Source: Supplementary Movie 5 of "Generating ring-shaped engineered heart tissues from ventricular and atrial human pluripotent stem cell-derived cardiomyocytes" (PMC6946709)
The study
The authors differentiate human embryonic stem cells (HES3-NKX2-5 eGFP reporter line) into atrial or ventricular cardiomyocytes, embed them in collagen to make ring-shaped engineered heart tissues (EHTs), and compare their electrical and mechanical behaviour.

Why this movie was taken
It is part of the optical mapping of atrial EHTs that were in arrhythmia when recorded. A prolonged electrical field stimulation pulse (a shock) is applied to the tissue. EHTs are loaded with the voltage-sensitive dye Di-4-ANBDQBS (excited near 630 nm, emission above 665 nm), so signal changes report membrane potential; blebbistatin is used to suppress contraction. Imaging is with a fast EM-CCD camera on a fluorescence macroscope. The display is in false colour (red to yellow and white, with dark areas); the colour scale is not explained. The movie opens with a title card, and recordings carry labels such as "EHT2". Frame interval, playback speed and scale are not given.

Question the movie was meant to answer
What effect, if any, does a field stimulation pulse have on the pattern of electrical activity in the ring?

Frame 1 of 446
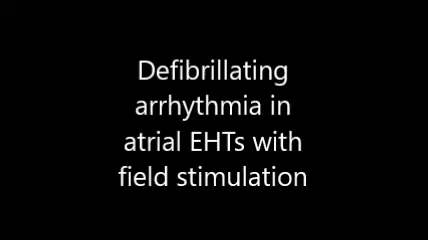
The system is a ring of human atrial-like cardiomyocytes, derived from embryonic stem cells and set in collagen. Cardiomyocytes in such tissue fire action potentials when inward sodium and calcium currents depolarise the membrane, and potassium currents then restore it. Gap junctions pass the depolarisation to neighbouring cells, so excitation travels as a wave with a refractory tail. A ring offers that wave a closed path: if the circuit takes longer to travel than the cells need to recover, a wave moving in one direction can re-enter its own starting point indefinitely. Atrial cells, with their generally short action potentials and refractory periods, favour this. Re-entry is therefore a likely basis for the arrhythmia here, though a rapidly firing focus could also sustain one.

The shock tests these ideas. A field pulse can depolarise much of the ring together, leaving a circulating wave no excitable tissue ahead of it; pacemaking cells might then restart a slower rhythm. Di-4-ANBDQBS will report membrane potential, while blebbistatin blocks myosin so that movement does not mimic voltage.

No tissue is visible yet. The title card says "defibrillating", which states the authors' interpretation, but the ring's rhythm and its response to the shock remain to be seen.

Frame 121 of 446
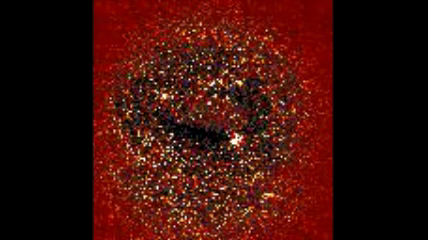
The ring's cardiomyocytes appear to be at different membrane potentials at this instant, as expected if excitation is passing through the tissue rather than gripping it all at once. Di-4-ANBDQBS gives a coherent dark stretch along one long side of the ring and a darker patch around the opposite shoulder, with a compact, very bright spot between them. The rest is speckled, probably because the dye's fractional voltage signal is small against noise.

Cells joined by gap junctions change voltage with their neighbours, so a coherent stretch could be a group sharing one phase of the action potential. Because the colour scale is unexplained, I cannot say whether dark means depolarised or recovered. The bright spot could be an excited patch, but uneven dye loading or residual movement could also produce it.

One tissue frame cannot reveal direction or rate, so re-entry and a rapid focus both remain possible. If these domains travel around the ring, re-entry gains support; if they stay put, they are probably not a wave. No shock is identifiable yet.

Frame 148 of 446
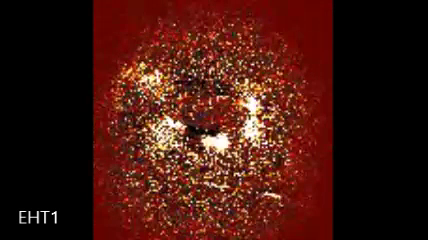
The ring is being driven by a fast source at the right end of the near side, which discharges about every six frames (near 125, 131, 137 and 143). Each discharge spreads both ways: one front runs clockwise along the near side toward the left flank, and a shorter, slower one climbs the right flank. Shortly after the previous frame most of the ring is dark, and the far side first fires near frame 134, when the first clockwise front reaches it. The source is therefore already cycling before any wave has gone round the hole, so whole-ring re-entry cannot be what drives it. A rapidly firing focus or a small local re-entrant circuit both fit.

The four or so active groups now are successive waves from this source, if bright means depolarised, as seems likely. Several fit in one ring only if each wavelength (conduction speed times refractory period) is short, as expected of atrial cells. A clockwise front now meets the source's other limb on the right flank, as one did about ten frames ago, so each finds the other's refractory cells. A dark strip persisting beside the hole may be residual motion.

A thin line outside the tissue flares abruptly in this last frame. It may be a stimulus artefact, but the ring does not fire as a whole.

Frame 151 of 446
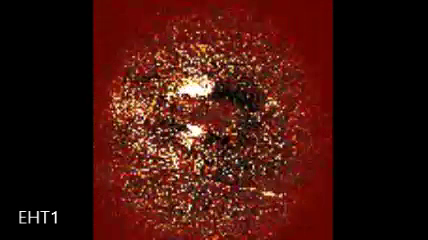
The source on the near side discharges once more and then falls silent, while the waves it has already launched keep travelling clockwise. Its last front spreads left along the near side, and the cells at the source are dark by this frame. An earlier front moves from the far-left shoulder along the far side, and another is crossing the left flank, where activity is diffuse. The group on the right flank fades after two opposing fronts meet there.

Several waves are therefore following each other round the hole, each depolarising the cells ahead and leaving refractory tissue behind. Because they come from one place that fires repeatedly and sends fronts both ways, their shared direction is not in itself evidence of re-entry around the hole.

The dark strip I had put down to residual motion is partly overtaken by the near-side group, so it more likely belongs to the voltage pattern. The line outside the tissue stays bright through these frames and the left half of the ring brightens diffusely, so a field pulse may be on. If so, it has not fired the whole ring, but it coincides with the source's last discharge.

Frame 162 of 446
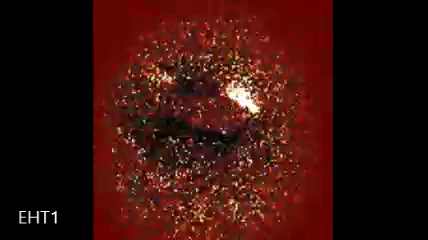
The source on the near side stays silent, and the ring now carries only the waves launched earlier, still moving clockwise one behind another. The leading one crosses the far side and fades on the right flank. The next, which was already on the left flank, passes the upper-left shoulder, crosses the far side and is now the strong group at the right shoulder. The last wave, launched from the near side as the source stopped, has climbed onto the left flank and is only now creeping across the far-left shoulder.

The far-side cells have fired twice about eight frames apart, recovering their inward current in between, which fits a short atrial refractory period. Conduction is slowing from wave to wave: the first wave seen took about 13 frames from the near side to the right flank, and this one has taken about 19. Incomplete recovery of inward current after rapid firing would do this. The near side, no longer driven, stays dark behind the last wave.

The leading wave may be blocked by refractory or poorly coupled cells beyond the right shoulder, or become too weak to detect. Nothing re-enters the near side, so sustained circulation round the hole looks unlikely.

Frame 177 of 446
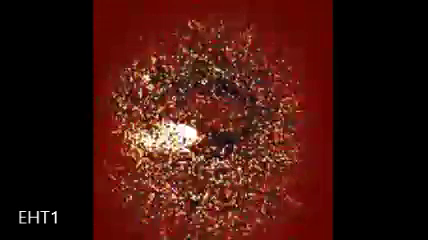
The arrhythmia runs out: the remaining waves fade on the right flank, none re-enters the near side, and the ring falls quiet for about five frames. The wave at the right shoulder dies first. The last one, which had crept over the left flank from the near side, then crosses the far side and dies at the same place. It took about 21 frames to get there from the near side, against about 13 for the first wave seen, so conduction has slowed greatly. With the near-side source silent, no new wave follows, which argues against a separate driver at the left shoulder.

The cells just beyond the stopping place last fired more than 20 frames ago. Refractoriness from rapid firing therefore explains this failure poorly; weak coupling, or a step in tissue size that a weak front cannot cross in this direction, is likelier. If the stimulus coincided with the source's last discharge, it may have ended the arrhythmia by silencing the source while launched waves ran on to block, though the source could have stopped by chance.

A broad group on the near left then fires. It could be a fresh beat from recovered tissue or the first part of a response to another pulse; it is still local.

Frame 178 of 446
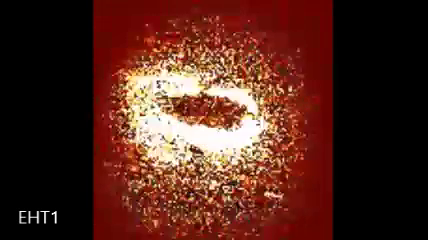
All of the ring's cardiomyocytes now depolarise together, most probably because a field pulse has arrived. Between consecutive frames the di-4-ANBDQBS signal rises around the whole hole, including the near side and right flank that were dark a moment ago, whereas earlier waves needed several frames to cross the far side alone. Cell-to-cell conduction at that pace could not spread so far, but an external field changes membrane potential throughout the tissue directly, opening inward-current channels wherever they have recovered. The hole stays dim, so this is not a flash across the whole field. The thin line outside the tissue flares at the same instant, exactly 30 frames after its last flare, which supports a stimulus artefact and makes this probably a second pulse.

The response supports my guess that bright means depolarised. It also shows that the cells beyond the right shoulder can still fire, so the earlier fading there was not due to dead tissue. The near-left group may have been the start of this response or a separate beat.

The pulse finds a ring that had already fallen quiet, so it excites rested cells much as pacing would. What follows recovery will show whether any wave returns.

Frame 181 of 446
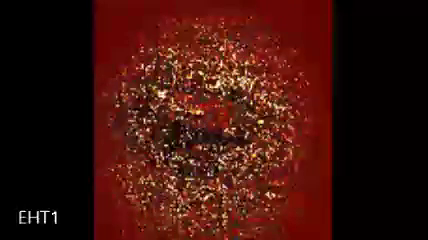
The ring's cardiomyocytes now repolarise almost as one, as potassium currents outweigh fading inward currents, and no circulating wave is visible as they recover. The di-4-ANBDQBS signal falls first on the near left, then along the rest of the near side and right flank. It lasts longest in the middle of the far side, before nearly the whole ring turns dark.

Recovery roughly follows the order of excitation: the near-left group fired first, while a small gap in the far side filled in last. Uneven polarisation by the field, or regional differences in action potential duration, could produce this staggering. A beat conducted from the near left is a poor alternative, because nearly the whole ring rose within a single frame.

Shared recovery removes the mixture of excited and refractory tissue that re-entry needs, but quiet this brief does not show that the tissue will stay free of rapid waves.

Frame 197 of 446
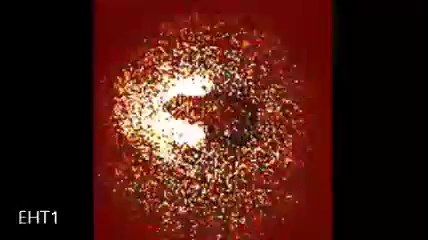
The ring now fires an organised beat that spreads both ways from the left flank, after a pause of about a dozen frames in which no circulating wave appears. The tissue around the hole first becomes almost uniformly dark as the cells finish repolarising, then speckle slowly returns without forming a coherent wave. A small group at the far-left shoulder depolarises first, the rest of the left flank follows, and two arms of similar length run along the far and near sides while the right flank stays dark.

This symmetry fits a pacemaking focus driving rested tissue better than one-way re-entry. Full recovery of inward current during the pause probably lets both fronts advance quickly; they should collide on the right and extinguish each other.

The line outside the tissue stays dim, so this beat is probably spontaneous rather than driven by a pulse. The right end of the near side, which drove the arrhythmia, shows no activity before the wave reaches it. The arrhythmia has probably stopped, but repeated beats of this kind are needed to confirm it.

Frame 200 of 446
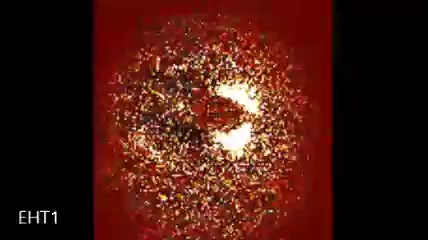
The beat's two wavefronts now converge on the right flank, as expected when a single source on the left drives a ring of recovered tissue. The two excited groups advance along the far and near sides at similar rates, bend round the right end of the hole and almost meet, with a narrow gap still between them. Once they meet, each front should find only refractory cells ahead and die, so this beat should not re-enter.

The near-side arm travels through the cells beyond the right shoulder, which the arrhythmic waves failed to enter, so those cells can conduct when approached from the near side. The far-side arm reaches only about as far as those waves did, so this beat does not test whether a clockwise front can pass. Block in one direction remains possible there.

Behind the fronts, the left flank loses signal and darkens, probably as potassium currents repolarise it, although display processing may emphasise the upstroke. If the bright segments do span the action potential, the wavelength is still shorter than the circuit. The ring could then still support re-entry, even though this beat is organised.

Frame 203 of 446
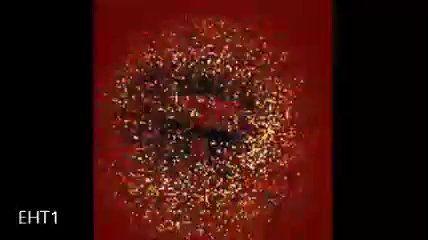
The beat ends by collision: its two wavefronts meet on the right flank and extinguish each other, leaving no wave to go round again. The two excited groups join into one crescent around the right end of the hole, which then shrinks and fades in place, and neither front reappears on the far or near side. Each front has met cells the other has just excited, whose sodium channels are still inactivated, so neither has anywhere to go. This supports a single source on the left and argues against re-entry for this beat.

The far and near sides are already dark as the right flank fires, and the last weak signal lingers on its outer edge, so recovery probably follows the order of excitation. Both sides look darker than the speckled tissue before the beat, which could be repolarisation accentuated by signal filtering; the bright length is therefore an uncertain measure of wavelength. One completed beat shows orderly conduction, but not yet a stable rhythm.

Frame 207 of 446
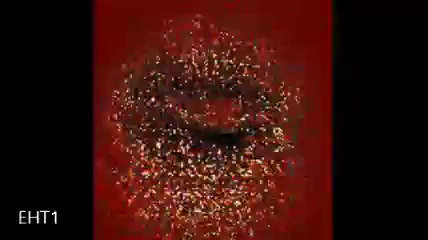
The ring's cardiomyocytes fall quiet after the collision, so the beat has ended without re-entering. The last weak excitation on the right flank fades within about a frame or two into scattered speckle, and no coherent excited group then forms or travels anywhere around the hole. Potassium currents are probably completing repolarisation and sodium channels regaining availability, leaving the tissue to wait for its next trigger. During the arrhythmia, by contrast, a new wave usually appeared soon after the last one faded.

A dark rim remains around the hole, strongest along its near edge, throughout this quiet. I was therefore too ready to assign that strip wholly to the voltage pattern: lingering repolarisation may contribute, but slight movement of the inner edge, if blebbistatin does not fully block contraction, could also cause it.

The silence favours termination of re-entry, though only another beat from the left would show that a pacemaker has taken over.

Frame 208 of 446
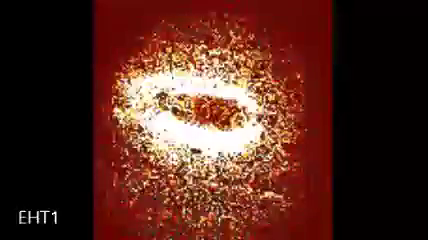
The ring's cardiomyocytes depolarise together, with no leading focus, so another field pulse is the most likely cause. One frame ago the tissue was quiet; now the di-4-ANBDQBS signal is high along both long sides and the right flank at once, whereas the last beat needed several frames to travel from left to right. A field opens inward-current channels directly wherever they have recovered, with no need for gap-junction relay. The previous quiet probably left most cells ready to respond.

The left flank, where that beat began, responds less strongly. Uneven field polarisation could explain this, as could cells there being slightly ahead or behind in their response.

The line outside the tissue flares with the response, 30 frames after the previous ring-wide event, just as that event came 30 frames after the flare at which the near-side source last discharged. So even a spacing suggests a timed train, with this as at least the third pulse. The line did not flare during the conducted beat, so it follows the stimulus rather than the tissue. This pulse arrives in tissue already beating in an orderly way, so it paces the ring rather than stopping an arrhythmia.

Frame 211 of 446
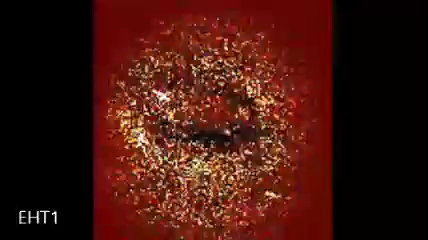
The ring's cardiomyocytes complete their shared response and recover within a few frames, without launching a visible travelling wave. The left flank fills in a frame after the long sides, so it was behind rather than ahead. As the origin of the last beat, it had rested longest, making leftover refractoriness a poor explanation. More likely, the field polarised those cells weakly and their neighbours excited them through gap junctions.

The di-4-ANBDQBS signal then falls over much of the near side and right flank, while the far side stays high for another frame and the left flank keeps the last weak patches. The late-firing left flank thus recovers late, but the far side's delay suggests a regional difference in action potential duration or a distorting signal filter.

The dark strip along the hole's near edge returns after this excitation, which fits either repolarisation or slight residual contraction. Near-synchronous recovery leaves little for re-entry to use, but the next rhythm must show the pulse's lasting effect.

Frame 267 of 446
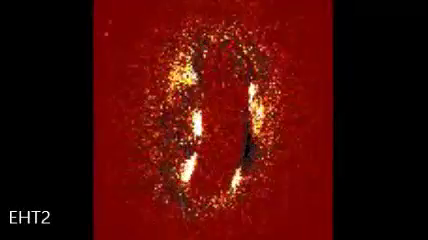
The first ring, EHT1, produces a second organised beat from the left after its shared response. Its tissue stays without a strong group for about 15 frames, then the far-left shoulder fires, the left flank follows, and two arms run along the far and near sides. The far arm reaches the right flank slightly ahead, and the near arm closes on it there as the clip ends. This repeats the earlier two-armed beat, so a slower focus on the left has probably taken over from the fast near-side source.

The recording then switches to a second ring, EHT2, which is in a fast, repeating arrhythmia with a cycle of about nine frames. Bright segments climb the inner edge of the right wall from the lower end on every cycle, and groups in the upper-left wall move down toward the lower left. The circulation is therefore counterclockwise on both walls. Part of each front also turns up the inner edge of the lower left, toward another descending the upper-left edge, so the thick left wall may hold more than one path.

This one-way order, with more than one wave in the ring at a time, fits re-entry. The signal is too weak across the top to follow a front through a whole lap.

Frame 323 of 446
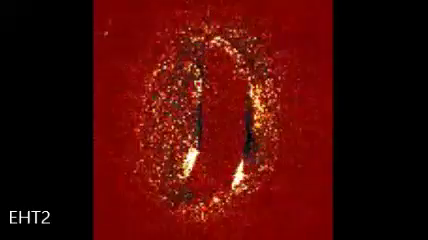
EHT2's arrhythmia continues unchanged, with the same sequence repeating about every nine frames. A group in the upper-left wall fires, moves down that wall over several frames and reaches the lower left; excitation then appears at the lower end and climbs the right wall, while the next wave is already starting at the upper left. This counterclockwise order recurs for six cycles in this interval. With more than one wave in the ring at once, the cells are out of phase because different stretches are being excited by different waves, and the short cycle implies fast recovery, as expected of atrial cells.

The bright and dark segments along the inner edge move with this cycle, including those near the lower end and on the right wall, so they belong to the travelling excitation or to small movements locked to it. They do not stay in place.

Steady one-way travel favours re-entry over a single focus, which would send fronts up or down both walls to a collision. The top carries little signal, so I still cannot follow one front through a complete lap. The left wall now lacks a coherent group, but the right wall is active, so this is one phase of the cycle. No ring-wide response marks a shock.

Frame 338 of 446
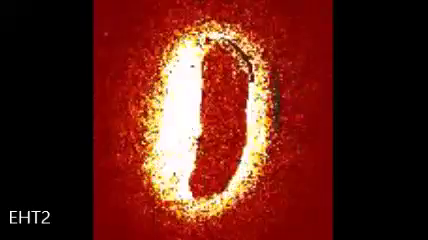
EHT2's cardiomyocytes depolarise almost together, most probably because the field pulse has arrived. Within three frames the di-4-ANBDQBS signal rises strongly along the whole left wall and most of the rest of the ring, far above earlier waves. Cells that fired moments before join in, so a prolonged field may be driving membrane potential directly as well as opening recovered inward-current channels. Dark strips at the upper-right inner edge and right outer edge could be oppositely polarised cells or tissue movement.

Up to this point the counterclockwise arrhythmia runs on: a wave starts in the upper-left wall, passes down it to the lower end, and activity climbs the right wall, with the next wave already firing at the upper and lower left when the ring-wide response begins. The pulse therefore catches the ring in mid-cycle, with some stretches excited and others recovering. Firing or holding nearly all of them at once should leave the circulating waves no excitable cells ahead.

Recovery will show whether the circulation was extinguished.

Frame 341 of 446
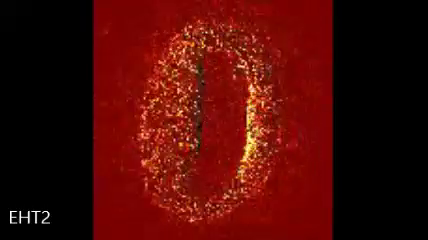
EHT2's cardiomyocytes repolarise nearly together, and no travelling wave emerges as they do. The di-4-ANBDQBS signal starts to fall partway down the left wall, then drops along that whole wall and both ends of the ring within about two frames, leaving only speckle. Potassium currents are probably restoring the membrane potential, and if a prolonged field was holding cells depolarised, its end would help release them at once. Cells recovering this closely in time offer a circulating wave little of the mixed excited and recovered tissue it needs.

The inner edge of the right wall keeps the last strong signal while a dark strip appears on the facing edge of the left wall. Later repolarisation on the right is possible, but this opposite pair also fits a slight sideways shift of the ring, making movement likelier than opposite polarisation for the earlier dark strips too. That right edge is therefore weak evidence for a surviving wave; whether excitation returns will decide.

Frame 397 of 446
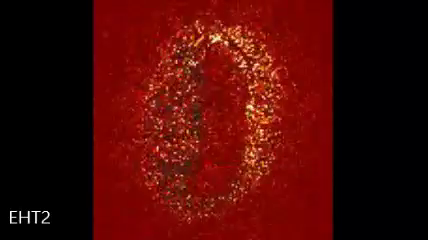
EHT2's arrhythmia has stopped: the ring stays quiet for about 20 frames after its shared recovery, more than two of its earlier nine-frame cycles, and then fires slow, organised beats from its lower end. The first beat begins at the lower left near frame 362. One arm climbs the left wall to the upper left and the top, another climbs the right wall, and the signal fades toward the upper right. The ring is quiet again, and near 385 a second beat starts at the lower end and takes the same two paths. In the current frame its excitation is spent on the left wall and remains at the top and right.

Two arms leaving one place and running toward each other fit a focus driving rested tissue, and no front goes on to start another lap. Excitation now climbs the left wall, where the arrhythmic waves ran down it. The interval between beats is about 22 frames, more than twice the earlier cycle, so cells have much longer to recover. A pacemaking group near the lower left is a reasonable guess for the source.

The right wall's inner edge stays brighter than the left through the first lull, which supports residual displacement of the ring rather than a surviving wave.

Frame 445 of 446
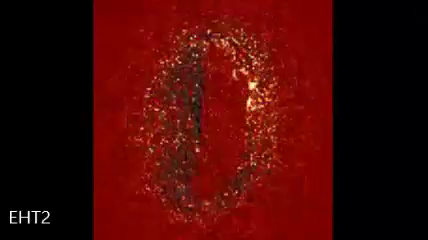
EHT2 keeps beating slowly and regularly from its lower end, so the conversion from the fast arrhythmia lasts to the end of the movie. Two more beats occur, starting near frames 404 to 407 and 430. Each begins around the lower end, on its right side first in one and its left side first in the other. One arm then climbs the left wall, where the upper part fires strongly a few frames later, while the other climbs the right wall. The left wall darkens as it repolarises, the last signal lies at the top and upper right, and the whole ring falls quiet before the next beat.

With the two earlier beats this makes four, spaced 21 to 24 frames apart, against about nine before the pulse. The two-armed spread and the silent gap fit a slow focus near the lower left; a circulating wave would keep some part of the ring excited. The small shift in the first site suggests a group of pacing cells or a variable exit rather than one fixed point.

The right inner edge dims during the quiet, so its earlier brightness was not fixed displacement; beat-linked movement or voltage fits better. The clip ends after four beats, so later recurrence cannot be excluded.

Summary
Atrial cardiomyocytes fire through sodium and calcium currents, repolarise through potassium currents and excite their neighbours through gap junctions. A commentary on this study argues that its slow upstrokes point to mainly calcium-driven action potentials [PMC7979815]. Frame numbers serve as times because the frame interval is unknown, and brighter di-4-ANBDQBS signal is taken as depolarisation, an inference the behaviour supports.

EHT1 begins with a source at the right end of the near side that fires every six frames (125–149) and sends waves clockwise round the hole. It stops at about 149, when a stimulus artefact appears; the waves already launched slow and die on the right flank by about 171. The ring depolarises together at 178 and 208. Between and after these, slow beats spread both ways from the left and converge on the right (195–203, 227–236).

EHT2 runs a counterclockwise sequence with a nine-frame cycle (237–336). It depolarises ring-wide at 338, stays quiet for about 20 frames, then fires four two-armed beats from its lower end, 21–24 frames apart.

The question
The pulse very probably ends the arrhythmia in EHT2 and probably does in EHT1. In EHT2 the order of conduction changes at the pulse, from fast one-way circulation to slow beats from one site, with no return of the fast rhythm by the end. In EHT1 a line outside the tissue flares at 148, 178 and 208, exactly 30 frames apart and not with conducted beats, so it probably marks three pulses. The first coincides with the source's last discharge; the other two meet quiet tissue and act like pacing. In simulations, depolarising the whole tissue leaves spiral waves no room to propagate [PMC10013017]. EHT2 fits this. EHT1's first pulse did not visibly fire the whole ring, so silencing the source fits it better.

Limits: the pulses carry no label, a flare already fading at 121 suggests an earlier pulse that left EHT1 in arrhythmia, no single front is followed through a full lap of EHT2, and there is no unstimulated control.

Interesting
First, EHT1's source is already cycling before its first wave reaches the far side at 134, so whole-ring re-entry did not drive it. A focus or a small local circuit could. Confidence is high that it is local, low on which; map it at higher magnification and test ablation of that spot.

Second, EHT1's clockwise waves stop on the right flank, even at 171 when the cells beyond had been silent for over 20 frames. Later beats collide at about the same place, so they do not show that a clockwise front can pass. One-way block from weak coupling or a step in tissue size is possible. Confidence is moderate; pace from each side, then stain connexins.

Third, both rings resume from a single site that is not where their fast activity was most evident: EHT1's left shoulder and EHT2's lower end. These may be pacemaker-like groups overdriven during arrhythmia. Confidence is moderate; record longer, block the pacemaker current with ivabradine and stain for HCN4.

